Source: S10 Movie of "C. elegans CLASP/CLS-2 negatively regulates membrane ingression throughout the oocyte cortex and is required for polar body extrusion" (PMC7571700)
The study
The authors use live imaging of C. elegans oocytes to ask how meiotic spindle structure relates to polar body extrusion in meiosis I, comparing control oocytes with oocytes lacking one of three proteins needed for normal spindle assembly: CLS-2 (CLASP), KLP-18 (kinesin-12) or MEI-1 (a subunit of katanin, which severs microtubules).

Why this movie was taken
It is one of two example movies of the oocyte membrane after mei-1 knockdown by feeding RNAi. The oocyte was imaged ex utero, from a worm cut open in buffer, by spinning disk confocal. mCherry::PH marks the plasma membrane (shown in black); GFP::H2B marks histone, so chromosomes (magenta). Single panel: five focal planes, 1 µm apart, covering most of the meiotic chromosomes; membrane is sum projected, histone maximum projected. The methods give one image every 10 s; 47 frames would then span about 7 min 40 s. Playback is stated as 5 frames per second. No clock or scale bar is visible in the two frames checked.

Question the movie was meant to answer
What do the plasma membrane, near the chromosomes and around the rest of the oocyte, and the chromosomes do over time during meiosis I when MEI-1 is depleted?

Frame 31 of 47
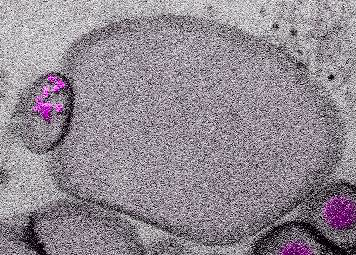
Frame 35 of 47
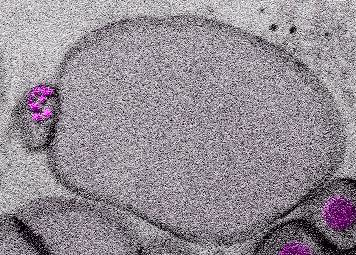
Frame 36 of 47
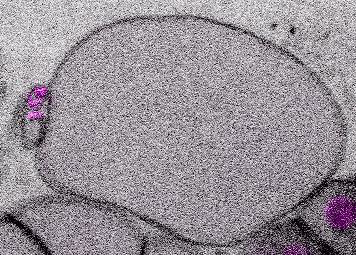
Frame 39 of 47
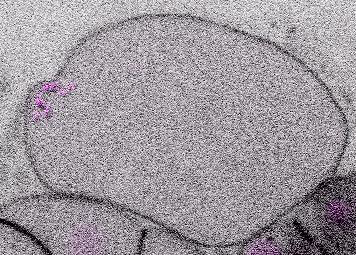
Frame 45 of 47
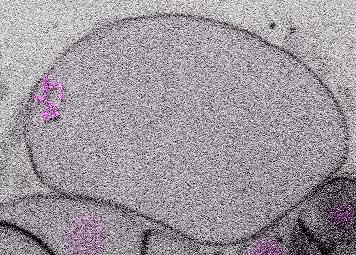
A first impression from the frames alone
The partition is lost first at the chromosome-free end, away from where the furrows last met, and survives longest beside the chromosomes. Seen: in frames 16-18 the last visible gap closes on the deep side near the chromosomes, with the lower furrow long and the opposite furrow short. In frame 36 the partition runs the full length of the polar body. By frame 37 it is gone at the chromosome-free end, where the oocyte outline runs straight into the polar body's free side, while a stub remains beside the chromosomes. It is gone by frame 39. Inference: if a residual cytoplasmic neck at the last closure point had reopened, the gap might be expected near the chromosomes. The surviving stub looks longer than the original short furrow. So opening may have begun at another site, by membrane refusion or an unsealed gap outside the planes, or chromosomes or spindle remnants may locally stabilise the partition. Asymmetric recoil of the long furrow from the old neck, or tilt of the polar body, could look the same.

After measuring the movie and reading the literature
Failing polar body opens first from one side
In two of two worm eggs filmed as an oversized polar body collapsed after katanin loss, the wall vanished first on the chromosome-free side; whether it broke at a new place could not be tested in this movie, and the sister movie points to the old closing place.

The test this claim most needs cannot be run here: the place where the furrows last met cannot be followed from closure to collapse. In the one sister movie where the comparison is possible, the result goes against the claim.

What is seen is the order of loss. In this katanin-depleted oocyte an oversized polar body holding all visible chromosomes stays closed in section for about 190 s. In frame 36 its wall is continuous. One frame later the chromosome-free stretch is gone, and the stretch beside and slightly beyond the chromosomes remains; by frame 38 a shorter, patchy piece is left. The planes barely changed across these frames (field correlation 0.94). Loss by frame 39 is less secure, because focus shifts at frames 39-40.

What is not shown is that opening began away from the old closure. The movie uses whichever five planes cover most chromosomes. Neighbouring cells correlate at 0.86 across closure, but at only 0.22-0.30 between closure and opening, with a further jump just before collapse.

The sister movie, S9, repeats the order of loss, making 2 of 2: the chromosome-free wall vanishes at frames 30-31, while a thick furrow beside chromosomes lasts about 40 s. There the last gap to close (y about 180-186, frames 26-27) and the first to reopen (y 186, frame 30) fall at the same level, in similar planes. That favours one breach at the old junction with unequal recoil. It is one cell and one narrow band near threshold, so I hold it at about 60%. Against a shared rule, the stub lies on the originally short furrow in S10 and on the long one in S9, and the S10 stub passes beyond the chromosomes.

Mechanism is untested. Chromosomes steadying the wall would fit both cells, but neither has a spindle or ring marker. The myosin movies do not settle it: by eye the ring remnant leaves the chromosomes in S18, but the distance measurements were contaminated, and in S17 it stayed close. The viewed frames of the control and cls-2 movies had no enclosed body that reopened.

The source paper reports the failure class (3 of 11) and apparently shows this oocyte in Fig 3I. Figs 3 and 4 and S6, S10 and S13 Figs do not mark where the wall opens. Fusion of unstable polar bodies is already known after anillin loss, as the paper cites. What remains new is a small detail in two cells.

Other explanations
1) Opening began outside the five planes and its edge swept through the section (about 25%). For: any hole in a disc-shaped wall looks like a front in a 5 um slab; planes shifted at frames 34-36. Against: no direct evidence; overlaps with the best explanation.
2) New breach by membrane refusion away from the neck (about 5%). For: the S10 in-plane geometry taken literally. Against: S10 planes differ; 0 of 1 testable movie supports it (S9).
3) Chromosomes or spindle remnants stabilise the nearby wall (about 10-15% as a contributor). For: stub beside chromosomes in 2 of 2. Against: no manipulation or tubulin marker; the S10 stub passes beyond the chromosomes; in S9 chromosomes lie both on the stub and outside the body, unlike S10.
4) Focus or tilt artefact (about 5% for frames 36-38). Against: field correlation 0.94. Local tilt of the polar body alone is not excluded; for frame 39 focus is a real confounder.

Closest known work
Nearest opened: PMC7571700 (the source): same oocytes, late regression in 3 of 11; does not describe side or order of wall loss. It cites anillin depletion giving large, unstable polar bodies that often fuse with the oocyte (its ref 7), and CYK-4/ZEN-4 depletion giving oversized rings and failed extrusion (its ref 6); those primary papers were not opened. PMC10569601 (opened at keyword passages): rings in klp-7, zyg-9 and cls-2 mutants usually collapse into one furrow that regresses; other genotypes, no full enclosure then reopening described there. PMC10709429 and PMC7760350 (abstract openings only): asymmetric ring closure in worm embryos; ascidian polar body midbody remnant. Left as new: only the order of wall loss, in two cells.

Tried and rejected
Whole-field focus artefact for frames 36-38: rejected. Dark chromosome edges mimicking a stub: rejected for frame 37 with the magenta-blind measure, not fully for frames 38-39. Duplicate frames: none; consecutive differences 49-54. Outline-width focus measure: uninformative; contrast used. NMY-2 centroid to chromosome distance in S17 and S18: contaminated by nearby bright particles, not relied on; in S17 it was small (2-14) at frames 16-20 except none large, which does not support a neck leaving the chromosomes there. By eye in S18 the NMY-2 focus shifts off the chromosomes as it fades. Needed but impossible here: tracking the closure site in full volumes, a ring or midbody marker with membrane, a cytoplasmic exchange test.

